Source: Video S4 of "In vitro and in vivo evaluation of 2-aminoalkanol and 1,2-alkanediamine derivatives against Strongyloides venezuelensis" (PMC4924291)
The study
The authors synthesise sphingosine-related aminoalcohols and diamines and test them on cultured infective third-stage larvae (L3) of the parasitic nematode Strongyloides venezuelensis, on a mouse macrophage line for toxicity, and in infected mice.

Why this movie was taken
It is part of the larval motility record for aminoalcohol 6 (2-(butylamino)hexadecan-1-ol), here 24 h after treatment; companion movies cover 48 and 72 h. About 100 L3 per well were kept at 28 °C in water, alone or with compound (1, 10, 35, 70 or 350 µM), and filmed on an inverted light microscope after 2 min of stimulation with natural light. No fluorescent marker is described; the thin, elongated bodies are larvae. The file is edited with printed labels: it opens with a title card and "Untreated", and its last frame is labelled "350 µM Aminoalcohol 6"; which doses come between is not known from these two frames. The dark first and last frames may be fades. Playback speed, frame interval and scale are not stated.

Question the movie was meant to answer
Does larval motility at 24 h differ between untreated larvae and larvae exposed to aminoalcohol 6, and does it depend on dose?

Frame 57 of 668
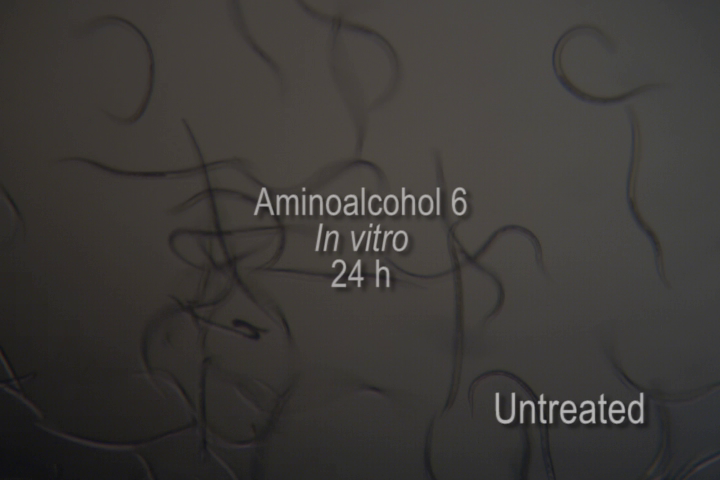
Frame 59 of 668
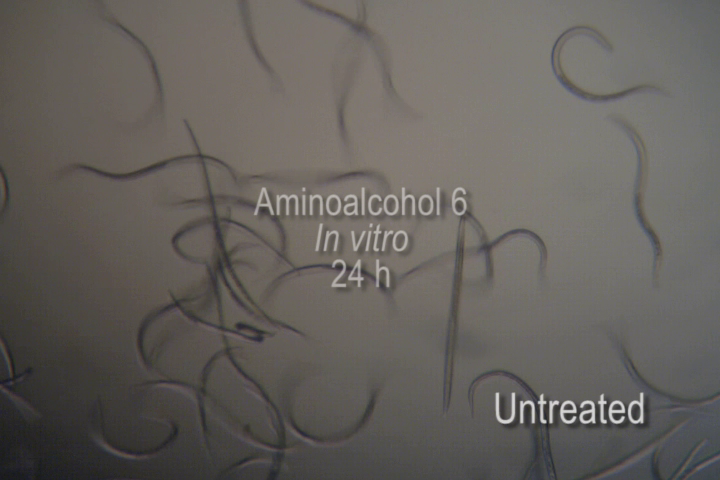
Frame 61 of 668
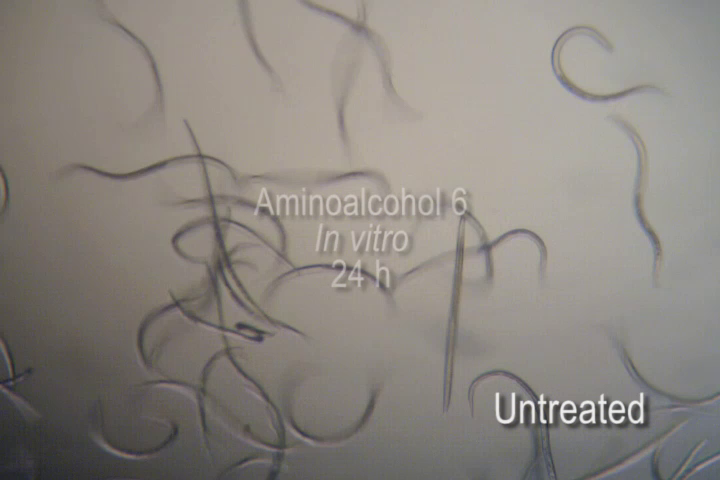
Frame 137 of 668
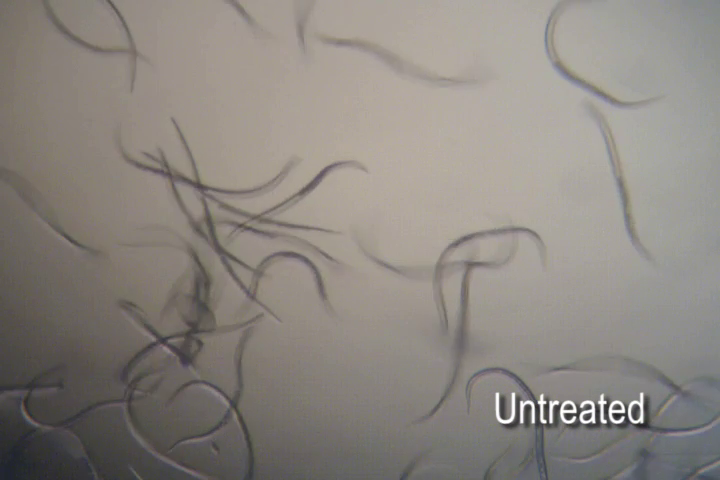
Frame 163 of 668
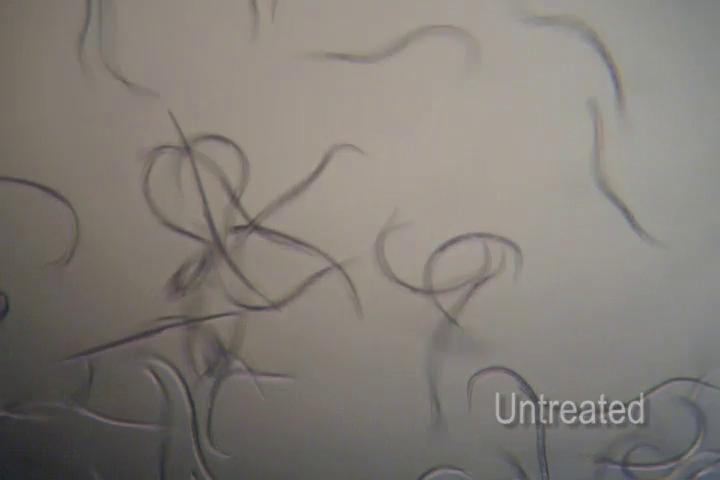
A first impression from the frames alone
Two neighbouring untreated larvae seem to bend in opposite phase, as if coupled. Seen: in the sampled frames, when the upper larva holds its C (61, 72, 106, 141), the lower one bows the opposite way. When the upper larva arches to the other side (124, 158), the lower one bows deeply the other way. In 89 and 137 the lower one is nearly straight. Their near ends stay close or touching throughout. The notes treated each larva as an independent oscillator, and Note 3 says neighbours bend out of step. Known: crowded undulating nematodes such as C. elegans can synchronise their gait through contact. Inference: mechanical or hydrodynamic coupling, possibly through the touching tips, links these two. About ten sampled postures could also match by chance or by aliasing. If coupling is real, larvae in a crowded well are not independent samples of motility.

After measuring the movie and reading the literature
Opposite bending in two larvae: chance not excluded
In one short clip, one pair of neighbouring untreated worm larvae bend in opposite directions in 32 of 40 distinct images, but over only about three beats, and larvae beating independently at a similar rate would often look the same, so coupling is neither shown nor ruled out.

Coupling between these two larvae is not shown, and the tests that would decide it (many beats, known frame rate, pairs at controlled spacing, isolated larvae) cannot be run on this movie. What can be seen is one pair, in one clip, for about three beats.

The opposite bending is real. In the 24 h untreated clip the two larvae at upper right lie end to end, and their bends have opposite sign in 32 of 40 non-repeated exposures (r = 0.58 at zero lag, 0.72 when the lower lags by 2-4 frames, phase-locking value 0.84). It is not a sampling artefact. Nor is it steady: the larvae disagree at 57, around 129 and at 165-169, and reversal offsets run from -3.3 to +5.4 frames. The ends overlap in many frames, but visible gaps open around 57-75, 99-105, 137-147 and 161-167.

Evidence against my reading comes from a comparison with three larvae elsewhere in the field: the neighbours have the highest phase locking in each window or tie for it, and the highest zero-lag agreement. Yet those distant larvae, which do not touch the pair, also give phase locking of 0.60-0.95 with it, one matching the neighbours at 0.95. Records this short produce high values without contact. Simulated independent beaters reach the pair's phase locking in 13-56% of cases, before allowing for a pair chosen by eye. Simulated tight coupling gives about 0.97, above what is seen, but with 60-88% power, and weak coupling was not simulated.

There is no replicate. S1 and S10 show the same untreated footage as S4, so three of three 24 h movies opened share one control clip. The 48 h and 72 h untreated clips differ but hold no cleanly traceable end-to-end pair.

The source paper uses motility as a viability endpoint; the passages read and both figures say nothing about bending phase. The nearest paper opened, PMC4277086, treats single swimming C. elegans. Searches found no pair-synchrony paper in nematodes; contact-driven synchrony is recalled from memory and unverified.

My inference is that similar natural rates with a chance starting phase are the simplest account (about 70%), with coupling of some kind about 22%. The warning that crowded larvae are not independent samples is not supported by this one pair.

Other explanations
1) Contact coupling through the crossing ends: about 15%. FOR: ends overlap in projection at several reversals; the pair ranks first or ties among the pairs measured. AGAINST: reversals also occur near visible gaps (147-150, 165), offsets change sign, and overlap in projection is not proof of contact at one depth. 2) Weak hydrodynamic coupling without contact: about 7%. FOR: opposite bending persists across gaps; weak coupling lies within the null range. AGAINST: no positive evidence; distant larvae reach similar PLV. 3) Shared drive (light or bulk flow): about 5%. FOR: all 3 distant larvae give fairly high PLV; the stem agrees in the second half (r 0.69 and 0.58). AGAINST: the stem's first-half r is 0.05 and 0.30, best lags of the distant larvae range from -8 to +8 frames, and no bulk movement is seen by eye. 4) Aliasing, repeated frames or splicing: about 3%. AGAINST: the pattern remains on 40 unique exposures, many per beat.

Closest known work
Nearest paper opened: PMC4277086 (passages only), C. elegans swimming posture and bending frequency. Same kind of undulation; single worms, nothing on pairs in the passages shown. Also opened: PMC10356847 (passages only), tracking of crowded overlapping slender bodies including nematodes; same imaging problem, 'synchron' found only in its references. Abstract only: PMC6963834 (antiphase side-by-side foils, imposed phase, not animals); PMC11461085 (aggregation of adult Heligmosomoides bakeri, non-periodic motion); PMC10940270 (aggregation of entomopathogenic nematodes). From memory and not found in checks: contact-driven gait synchronisation in C. elegans and collective undulation in vinegar eels; leads only. What is left as new: nothing established; one unreplicated Strongyloides pair in which coupling is not excluded.

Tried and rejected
Wrap-around time shift of the pair: 37% of shifts give r at least as strong, but any two rhythmic traces do that, so it is descriptive only. Kymographs in the S4 edelfosine, S5 and S6 clips for a cross-recording null: most traces broke at crossings, no numbers claimed. Automated gap totals: unreliable. Half-cycle covariation: 4 values only. The distant-larva comparisons use fixed-line traces over 27-57 decoded frames (roughly 1.5-3 beats, duplicates included for PLV), so they are few and not independent. Stem PLV depends on end trimming: 0.73-0.75, 0.68-0.70. Full midline curvature was not traced. Absolute beat frequency cannot be given, as frame rate is unstated.

